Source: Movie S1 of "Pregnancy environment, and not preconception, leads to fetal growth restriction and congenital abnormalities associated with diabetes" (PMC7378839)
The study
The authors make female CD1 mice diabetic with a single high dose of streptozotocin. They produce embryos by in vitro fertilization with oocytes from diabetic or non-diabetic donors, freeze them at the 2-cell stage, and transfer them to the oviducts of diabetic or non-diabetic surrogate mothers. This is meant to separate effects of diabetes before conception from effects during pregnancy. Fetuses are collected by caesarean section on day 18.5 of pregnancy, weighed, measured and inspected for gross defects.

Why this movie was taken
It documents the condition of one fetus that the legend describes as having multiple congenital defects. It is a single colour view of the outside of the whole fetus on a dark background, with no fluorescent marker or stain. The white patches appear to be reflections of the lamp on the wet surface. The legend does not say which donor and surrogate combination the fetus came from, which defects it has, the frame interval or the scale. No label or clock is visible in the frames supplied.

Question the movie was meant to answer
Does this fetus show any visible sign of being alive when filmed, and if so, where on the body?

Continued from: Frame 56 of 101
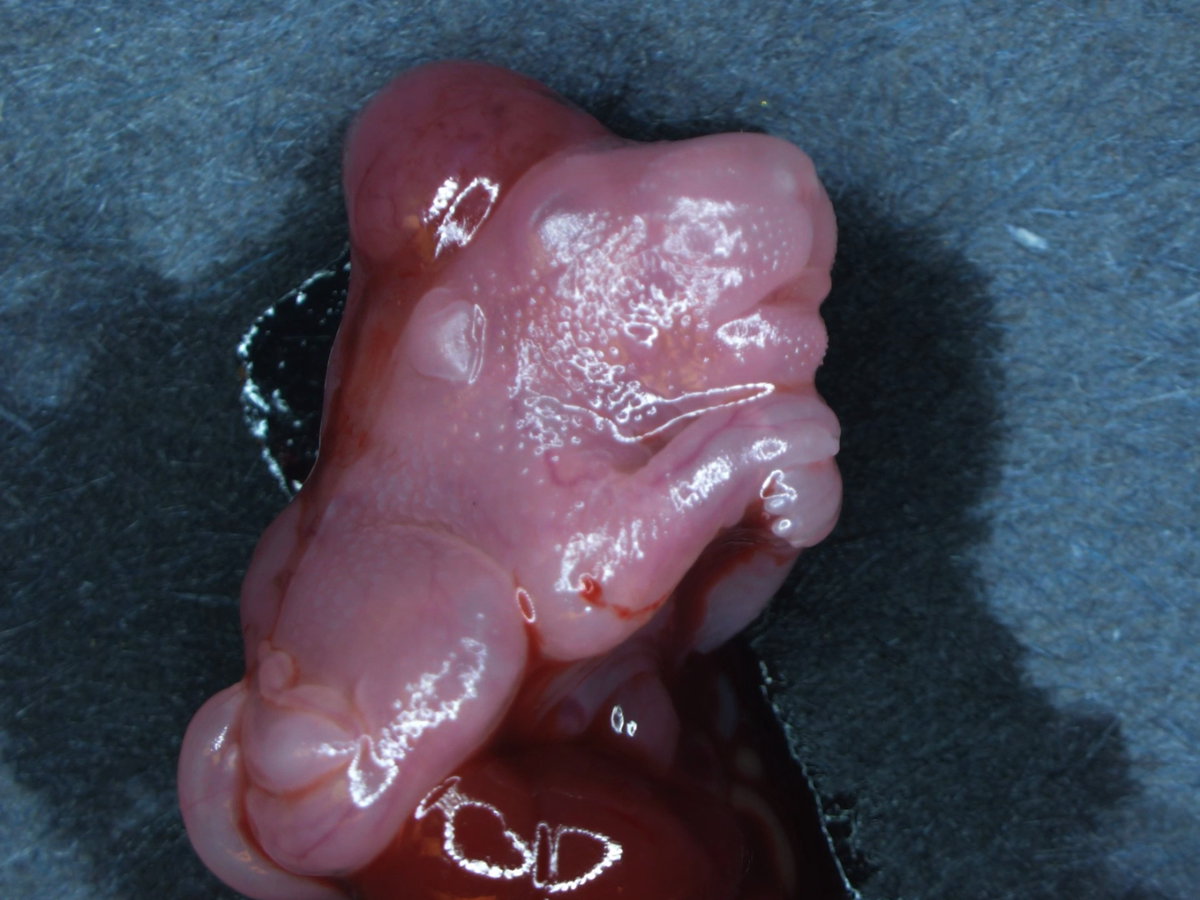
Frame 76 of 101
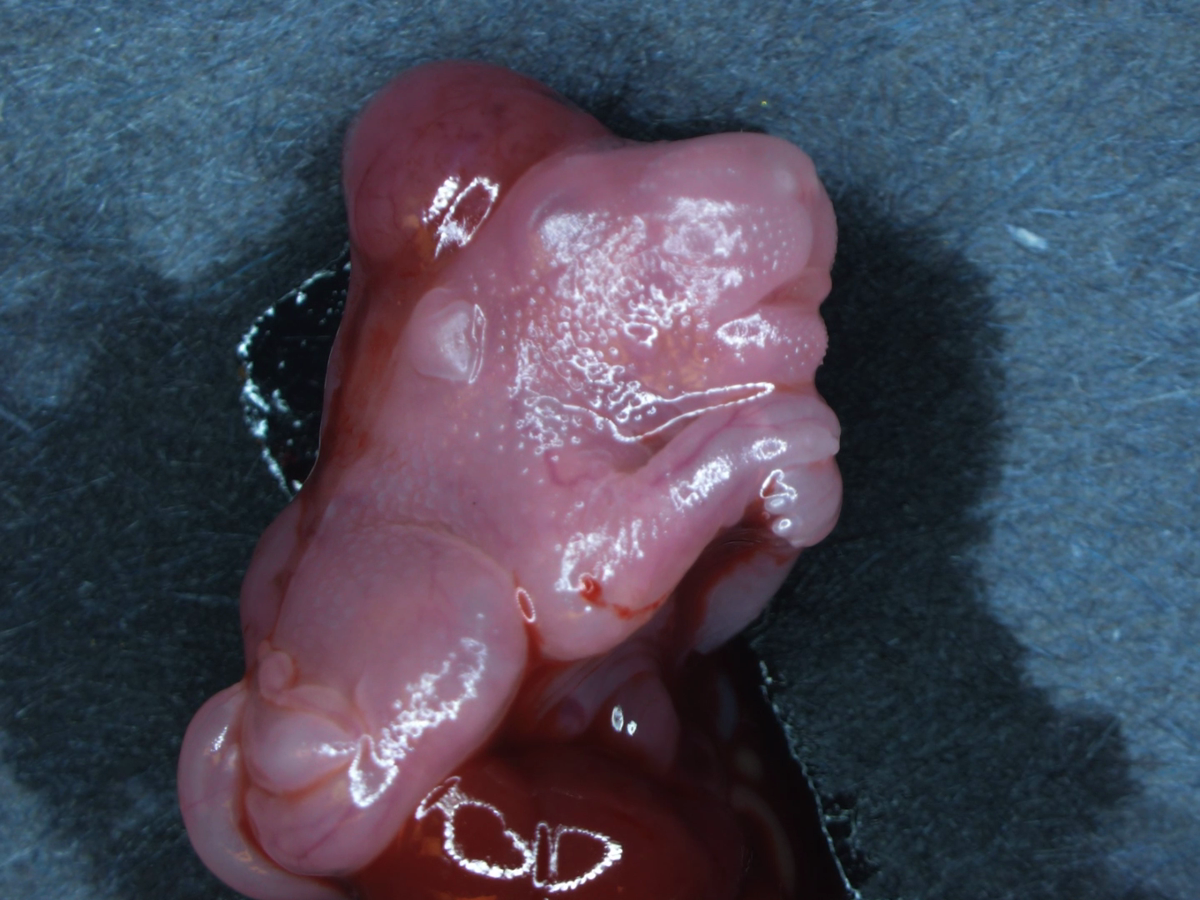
The exposed heart now keeps a steady beat, with no visible sign of failing over this interval. Beats begin at frames 59, 64, 69 and 74, exactly five frames apart, as a stable rhythm from intact pacemaker tissue and conduction would produce. Each beat runs through the same ordered sequence: the lobe's free edge pulls in within a frame or two, then returns outward over about three frames. Such an orderly sequence makes uncounted extra beats unlikely, though the unknown frame interval still leaves the rate in real time open.

The edge moves by about a twentieth of the lobe's width, to the same contracted and relaxed positions from beat to beat, so there is no progressive distension or weakening. The glints fade more abruptly than the edge relaxes, because they vanish once the surface tilts past the lamp's angle. The edge is the better guide, and it supports fast contraction and slow relaxation.

The bead beside the lobe does not visibly beat. If it is an atrium, its contraction is not resolved; it may instead be a vessel or other tissue. Output and blood oxygen remain unknown.

Face, forelimb and flank make no movement of their own, only a slight passive rocking with each beat, and there is no gasp or limb reflex. The heart can continue without brain drive, so its beating shows cardiac life, but not working respiratory or motor circuits.

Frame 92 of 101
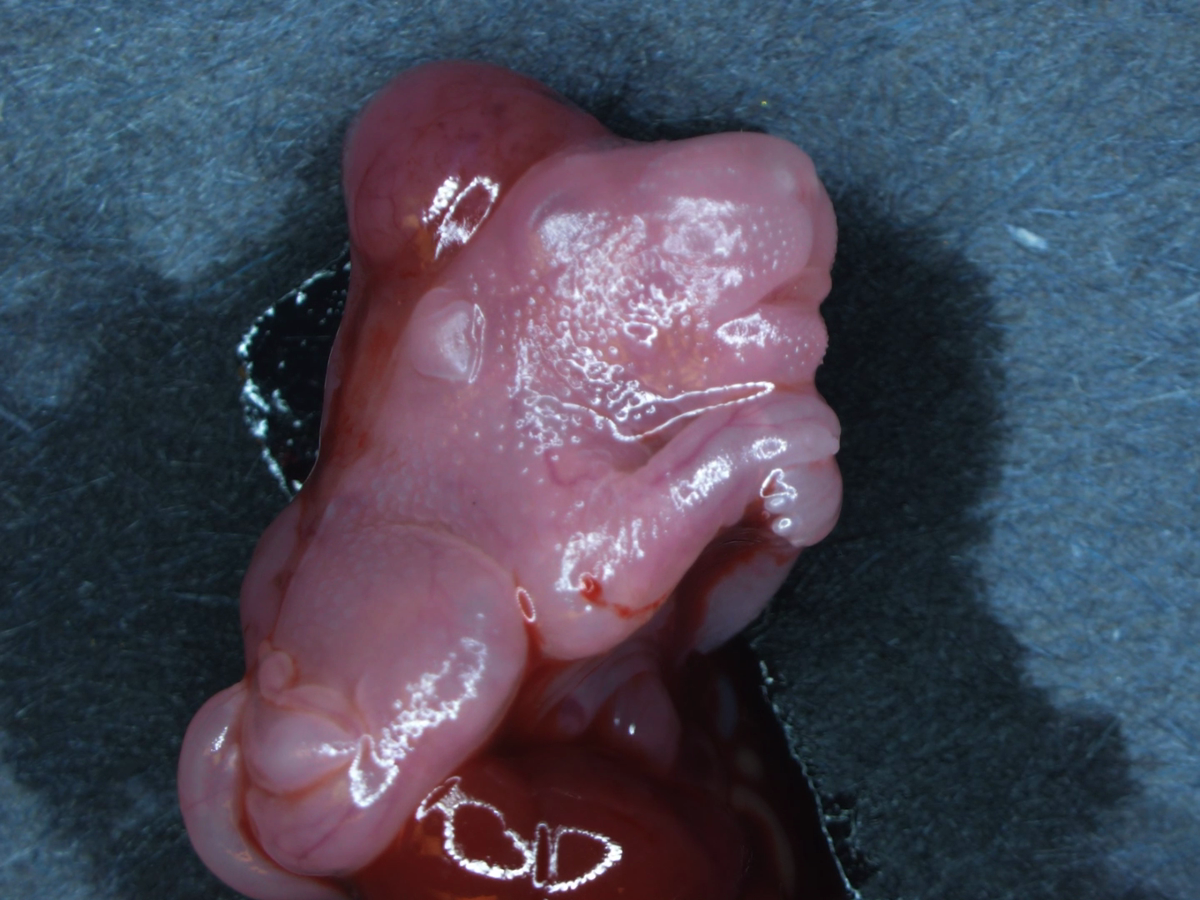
The exposed heart is still beating with no sign of slowing or weakening, so its pacemaker and contractile cells must still have energy. In other work, embryonic mouse heart muscle makes ATP from glycolysis as well as the tricarboxylic acid cycle, and tolerance of low oxygen is lost after birth [PMC4121533]; neonatal hearts also rely on glycogen [PMC8612745]. Such reserves probably help here, though residual oxygen could also contribute.

Beats begin at frames 79, 84 and 89, again five frames apart. In each, the lobe's lower free edge is pulled in at the onset and eases out over about three frames, while the glints separate, drop to a small pair and then to a speck. Frame 92 falls late in a beat, with the lobe most of the way back to its relaxed outline. The contracted and relaxed positions match those of the preceding interval, so neither the rhythm nor the extent of shortening is visibly declining.

The quick inward movement and slow return make the glint phase probably systole, although a surface view cannot show pressure or valve timing.

Face, forelimb and flank show only slight rocking in step with the beat, with no gasp or limb reflex. In newborn mammals under severe oxygen lack, the heart's activity can outlast breathing by several minutes [PMC4562557], so this pattern would fit a fetus that is no longer breathing, but it does not establish why breathing is absent.

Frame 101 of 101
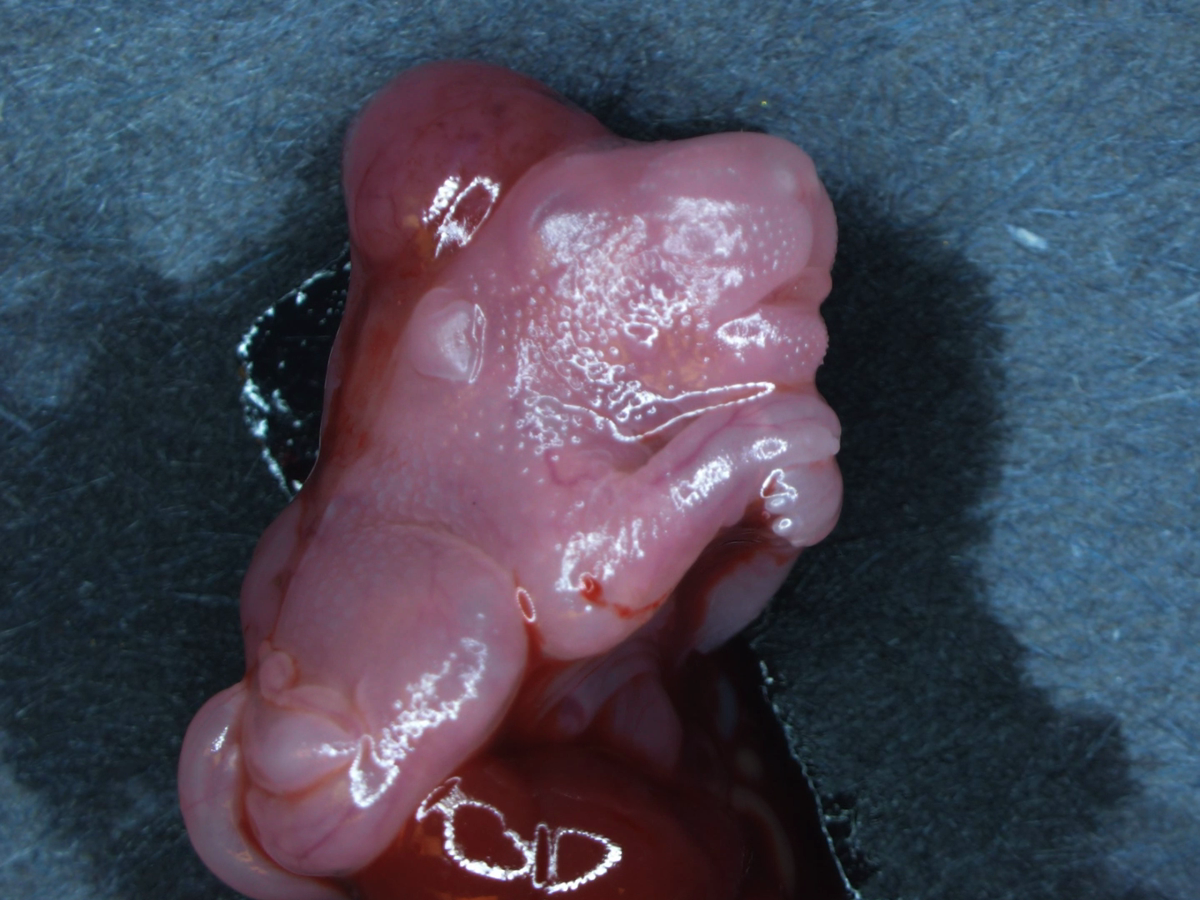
The exposed heart completes another beat, then pauses. The beat begins on schedule at frame 94; the lobe's glints are large through frame 96, fall to a small pair at 97 and to a speck at 98. On the five-frame pattern the next beat was due at frame 99, but no glint or inward pull follows through 101. A delayed or dropped beat probably explains this, from slowed pacemaker firing or failed conduction as the fetus cools or runs short of oxygen. The delay is still shorter than the ten-frame gap between the first two beats, so it is not evidence of arrest.

The lobe's free edge keeps moving outward through the final frames, beyond where it reached between the regular beats, so the ventricle is probably still relaxing and filling. The dark red mass below also settles back away from it, as expected once the pull of contraction stops. This continued relaxation argues against the beat having occurred unseen. It also makes the lobe look more like it did in the opening frames, which fits those having been a pause too.

Face and limbs make no movement of their own. The fetus shows life only as heartbeat, and the movie ends too soon to tell whether the rhythm resumes.

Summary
A near-term mouse heart generates its own rhythm: pacemaker cells fire, conduction spreads the signal, and muscle shortens without orders from the brain. This fetus probably has exposed brain at the crown and an open ventral wall, leaving what is most likely its heart in view beneath the forelimb.

In frames 1–26 the lobe is at rest. The first few frames are smoothed by compression, but from about frame 8 the outline is sharp and does not move, so this is a real pause. The first beat comes at frame 27 and the next at about 37. Later onsets at 43, 49 and 54 show the interval shortening from ten frames to six, then five. The rhythm stays at five frames through the last onset at 94. In each beat the lobe's free edge pulls in within one or two frames and relaxes over several, as contraction and relaxation should. The beat due at frame 99 does not appear, and the lobe is still relaxing outward when the movie ends. Jaw, limbs and flank never move on their own; they and the dark red mass below are only tugged slightly by the beat.

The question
Yes: the fetus shows a sign of life, a repeated contraction of the exposed organ beneath the forelimb, most likely the heart. The movie answers clearly that an organ moves by itself, and where. Thirteen beats recur at one site between frames 27 and 97. Small passive shifts spread from there into neighbouring tissue, mainly the dark red mass, while the background stays fixed. That the organ is the heart is a strong inference from position, exposure, rhythm and the fast-in, slow-out motion, and the movie's legend calls it a heartbeat. Frames 1–26 alone would not show life. No gasp or limb reflex appears, and the movie cannot establish useful circulation, true heart rate or prospects of survival.

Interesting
1. The beat interval shortens from ten to five frames, then a beat is missing. This could be a pacemaker recovering its rate after a pause, beating in bursts, or intermittent conduction block in a cooling, oxygen-poor heart. The timing pattern is secure; the cause is a guess. An electrocardiogram with fast video, at controlled temperature and oxygen, would separate these.

2. The lobe contracts to a similar outline in every beat, but relaxes less when beats come closer together: its edge moves by about a tenth of its width in the first beat and about half that in the regular rhythm. Shorter filling time is the simplest explanation; slowed relaxation in oxygen-poor muscle could add to it. The measurement is fairly secure, the cause uncertain. The bead beside the lobe shows no beat, so whether it is an atrium is open. Ultrasound or calcium imaging, then histology, would test both.

3. Probable exencephaly accompanies a ventral defect apparently reaching the chest. This could reflect one early disturbance affecting several closures, or separate failures. In other work, mouse mutants in Wnt planar-polarity genes combine ventral wall and neural tube closure defects [PMC11809137], so a shared cause is possible, but nothing here identifies one. Micro-CT of this fetus, and defect co-occurrence across all donor–surrogate groups at neural-tube-closure stages, would help.

